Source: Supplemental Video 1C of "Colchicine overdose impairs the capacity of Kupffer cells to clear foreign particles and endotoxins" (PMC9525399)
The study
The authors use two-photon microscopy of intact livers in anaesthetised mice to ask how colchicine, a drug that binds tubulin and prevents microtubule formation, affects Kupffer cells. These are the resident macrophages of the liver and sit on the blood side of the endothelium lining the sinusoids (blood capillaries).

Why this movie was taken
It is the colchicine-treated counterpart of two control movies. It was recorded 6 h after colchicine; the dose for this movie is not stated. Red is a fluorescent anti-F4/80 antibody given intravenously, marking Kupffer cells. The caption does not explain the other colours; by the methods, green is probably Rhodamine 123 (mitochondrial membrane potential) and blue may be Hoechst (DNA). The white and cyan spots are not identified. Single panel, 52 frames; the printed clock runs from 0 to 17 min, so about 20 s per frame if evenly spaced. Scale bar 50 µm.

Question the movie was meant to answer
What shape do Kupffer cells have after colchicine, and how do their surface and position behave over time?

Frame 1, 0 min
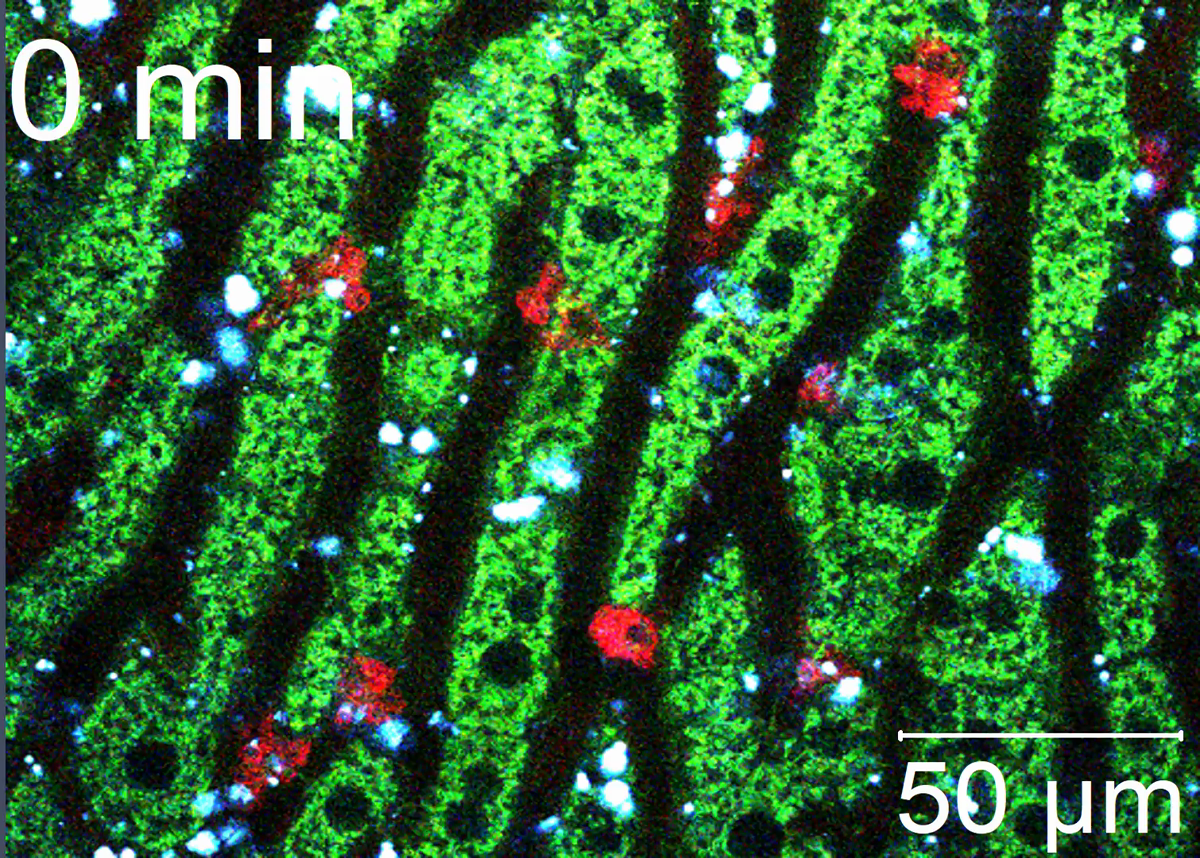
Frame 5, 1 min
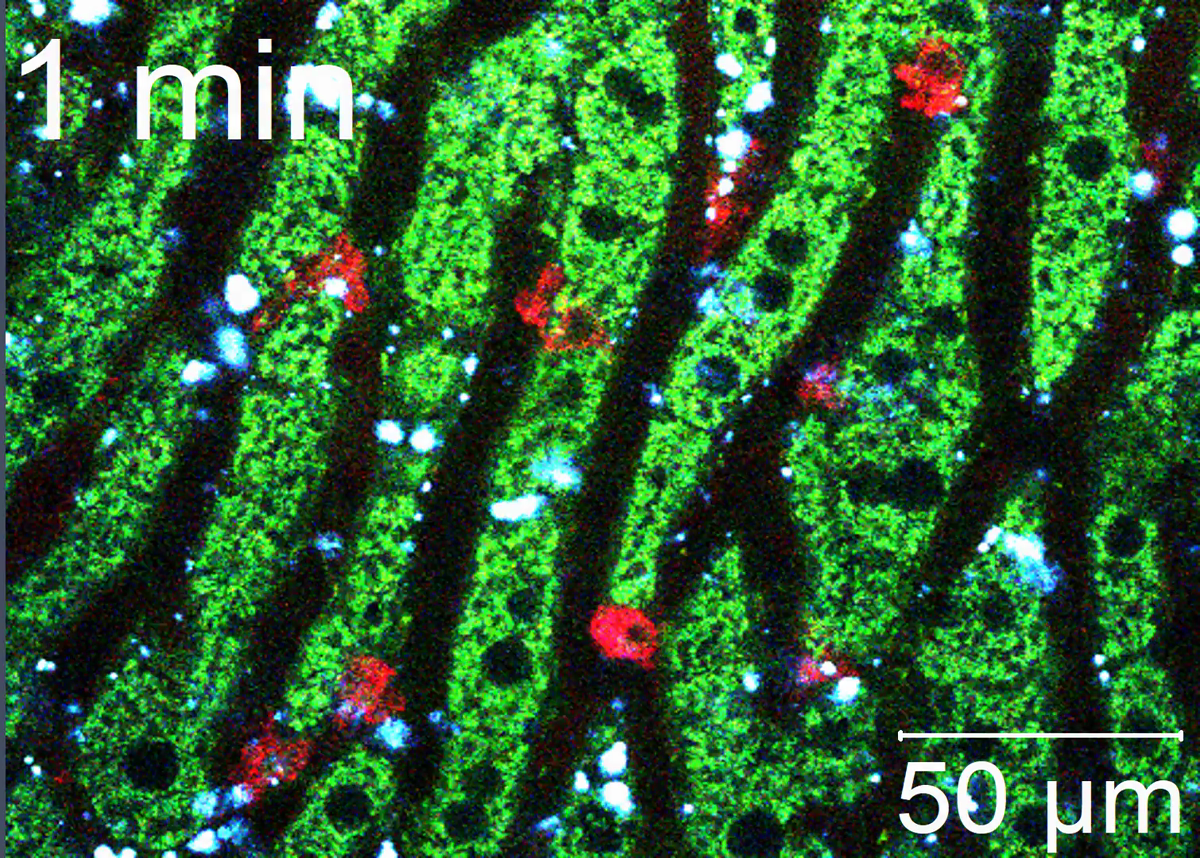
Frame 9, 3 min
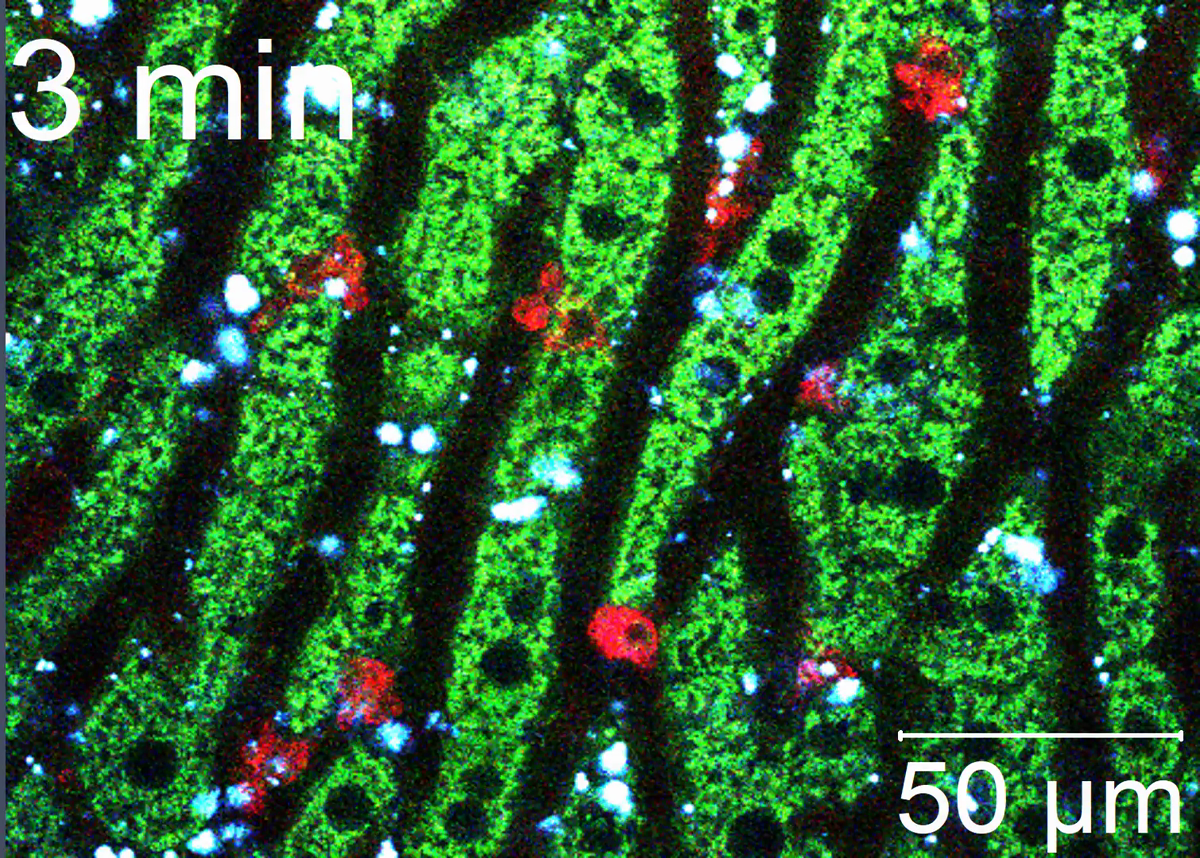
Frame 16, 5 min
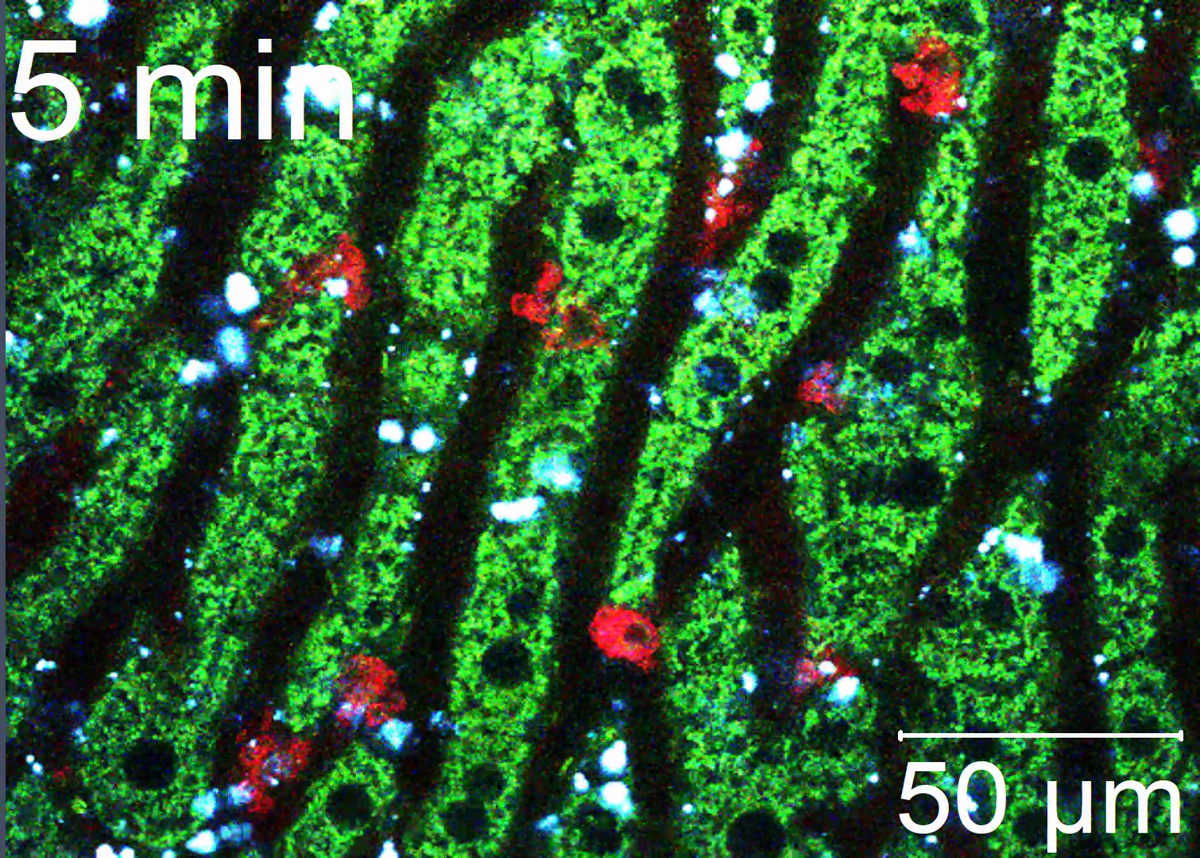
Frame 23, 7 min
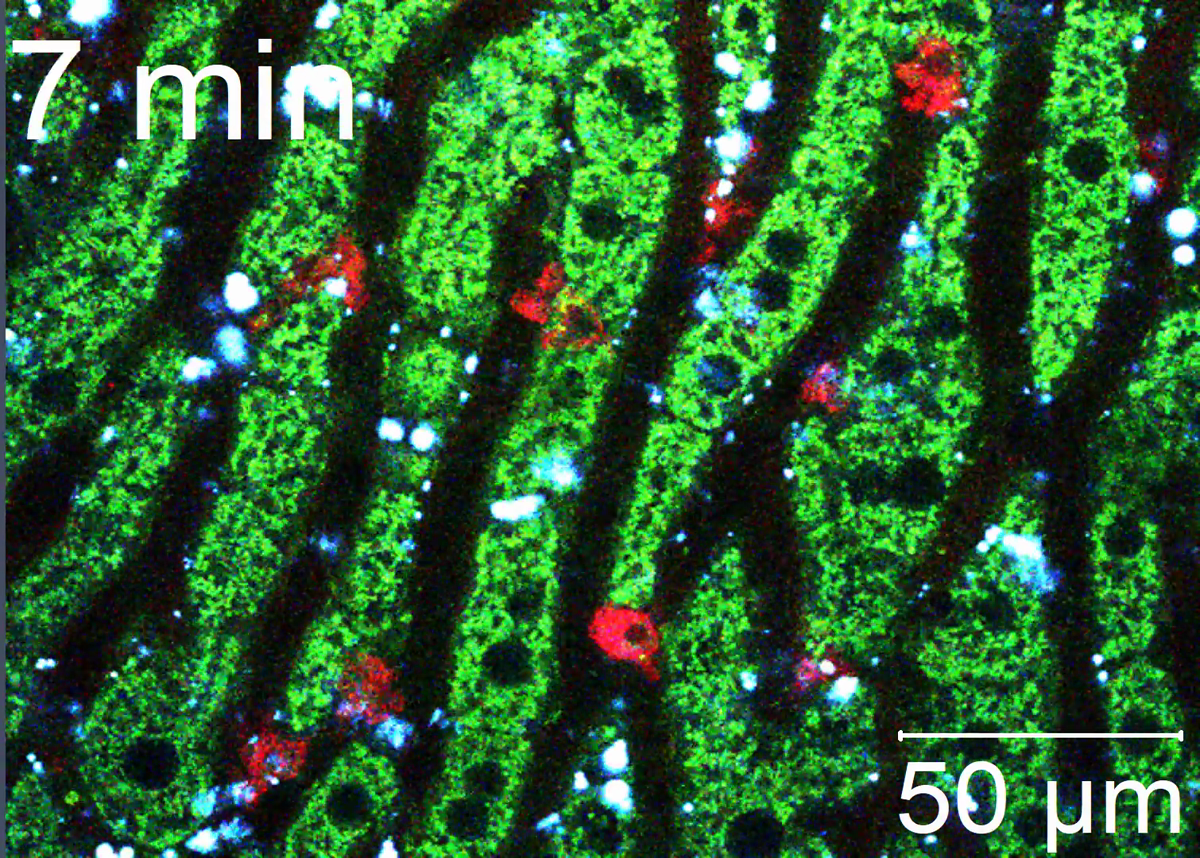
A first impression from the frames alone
The one cell that stays extended spans two sinusoids and touches droplet-like bodies at both ends. The F4/80 bridge runs from one sinusoid through the hepatocyte plate toward the next. A bright droplet is embedded in its wide end, and a cluster of bright bodies lies at its far tip. The bridge and the bodies keep their relative positions for 17 min while other Kupffer cells are compact. If the droplets belong to stellate cells, which is a guess, contact with stellate cells or hepatocytes could hold this cell extended without microtubules. The dose is not stated, so incomplete drug action in this cell is an alternative. A cell lying over or under the plate in projection is another.

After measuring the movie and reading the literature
Stretched liver macrophage crossing between two blood capillaries
In one colchicine-treated mouse, 2 of 10 liver macrophages scored reach into a row of liver cells towards the next capillary instead of being simply round, but the bright droplets near one of them do not explain it, because compact macrophages lie near such droplets just as often.

First, what cannot be tested: these are single-plane movies, so whether the cell breaches the endothelium, lacks microtubules, or touches stellate cells is unknown. The droplet test, which could be run, came out against the proposed anchoring.

Kupffer cells normally stretch along the liver's capillaries, and colchicine rounds them up. Here 2 of 10 scored cells instead enter the hepatocyte plate. The first reader's cell runs from one sinusoid obliquely to the edge of the next, and remains after removing green bleed-through. Of 36 objects in five movies it is the most plate-embedded by the plain mask (0.73 of its area). Mitochondrial green beneath it is 69, against 133-146 in flanking plate and 24 in sinusoid; 0.2% of random plate placements are as dark. It fills a gap, groove or cross-channel rather than being simply overlaid.

Three details differ from the claim. The cell is not alone: a neighbour has blobs in one sinusoid and a ring and tail in the plate, judged by eye. The bridge splits at stricter thresholds, so two fragments remain possible. The tip stops 1.0-1.6 um from the nearest large bodies. Positions hold, but the thin part loses about 31% of its red against 4-16% in compact cells. Small bodies dim to 0.77 and local texture changes most near the bridge, so focus drift can account for it.

The droplets do not single this cell out. Chance gives as many neighbours 12% of the time; a compact cell has more, and the second plate-entering cell has one small one. Cells lie near droplets at or a little above chance in all five movies scored, with and without colchicine. That weak excess may be real tissue architecture. Calling the bodies stellate-cell retinoid is plausible but unlabelled.

Two results cut against calling the geometry ordinary. No other scored cell is as plate-embedded. And one mask puts more treated than control cells outside sinusoids (10/17 vs 3/19), though another removes the difference (12/17 vs 11/19). A control cell strung between sinusoid profiles beside bright bodies is a single supporting example.

The paper prints this field in Fig. 4B at 2 mg/kg, describing rounded cells without protrusions. Its Fig. 3 keeps some elongated or irregular profiles at that dose. The nearest opened paper, a review, says Kupffer cells normally reach towards stellate cells and hepatocytes. What is left is small: two incompletely rounded cells in one field, cause untested. A z-stack with endothelial and tubulin labels would decide it.

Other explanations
1. Stellate or hepatocyte contact holds the cell extended without microtubules: about 5%. For: bodies at both ends. Against: compact cells have equal or more; cell 2 lacks large ones. Untestable for cause here.
2. A process through the endothelium into the space between hepatocytes: about 20%, may coexist with the main account. For: displaced green under the bridge; cell 1 is the most plate-embedded of 36 objects. Against: no endothelial marker.
3. Two cells or fragments in line: about 15%. For: split at thresholds 50 and 60. Against: joined at 40 and aligned.
4. Pure projection above or below the plate: about 10%. For: some green remains. Against: green far below plate values.
5. Incomplete drug action in this cell: about 15% as contributor. Dose is 2 mg/kg; sections shown at that dose show tubulin loss in KCs, yet some elongated or irregular F4/80 profiles remain. No tubulin imaged in this cell.
Probabilities overlap.

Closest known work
PMC10485603 (passages opened), the nearest opened paper: KCs reside in sinusoids and reach into the space of Disse towards stellate cells and hepatocytes, citing Bonnardel 2019. Same: contact beyond the sinusoid is normal. Differs: review; no colchicine; no plate-crossing cell. Left as new: only that 2 of 10 cells in one field keep a plate-entering shape at 2 mg/kg.
PMC9525399 (source, opened): prints the image, does not describe the cells.
PMC6876284 (Bonnardel 2019): attempted, unavailable.
PMC3932198 (search result only): vitamin A autofluorescence of stellate cells in vivo; supports the droplet identity guess.
PMC4272306 (search result only): nocodazole enlarges adhesion complexes via RhoA; not macrophages.
Searches reach open-access titles and abstracts only.

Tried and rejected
Splices or repeats: frame differences steady at 20-24, drift 2 px. Bleed-through: bridge survives subtraction of 0.28G. Pure overlay: disfavoured. Droplet specificity: P 0.12 for cell 1, higher counts in a compact cell, weak general excess in all five movies. Retraction: focus drift measured and sufficient in size to confound it. Drug effect on cell position outside sinusoids: sign and significance depend on the mask, P 0.014 to 1.0. My earlier identification of the 70% object as cell 2 was wrong. The a check object list includes text-overlay fragments, masked later; small n and simple thresholds limit checks.

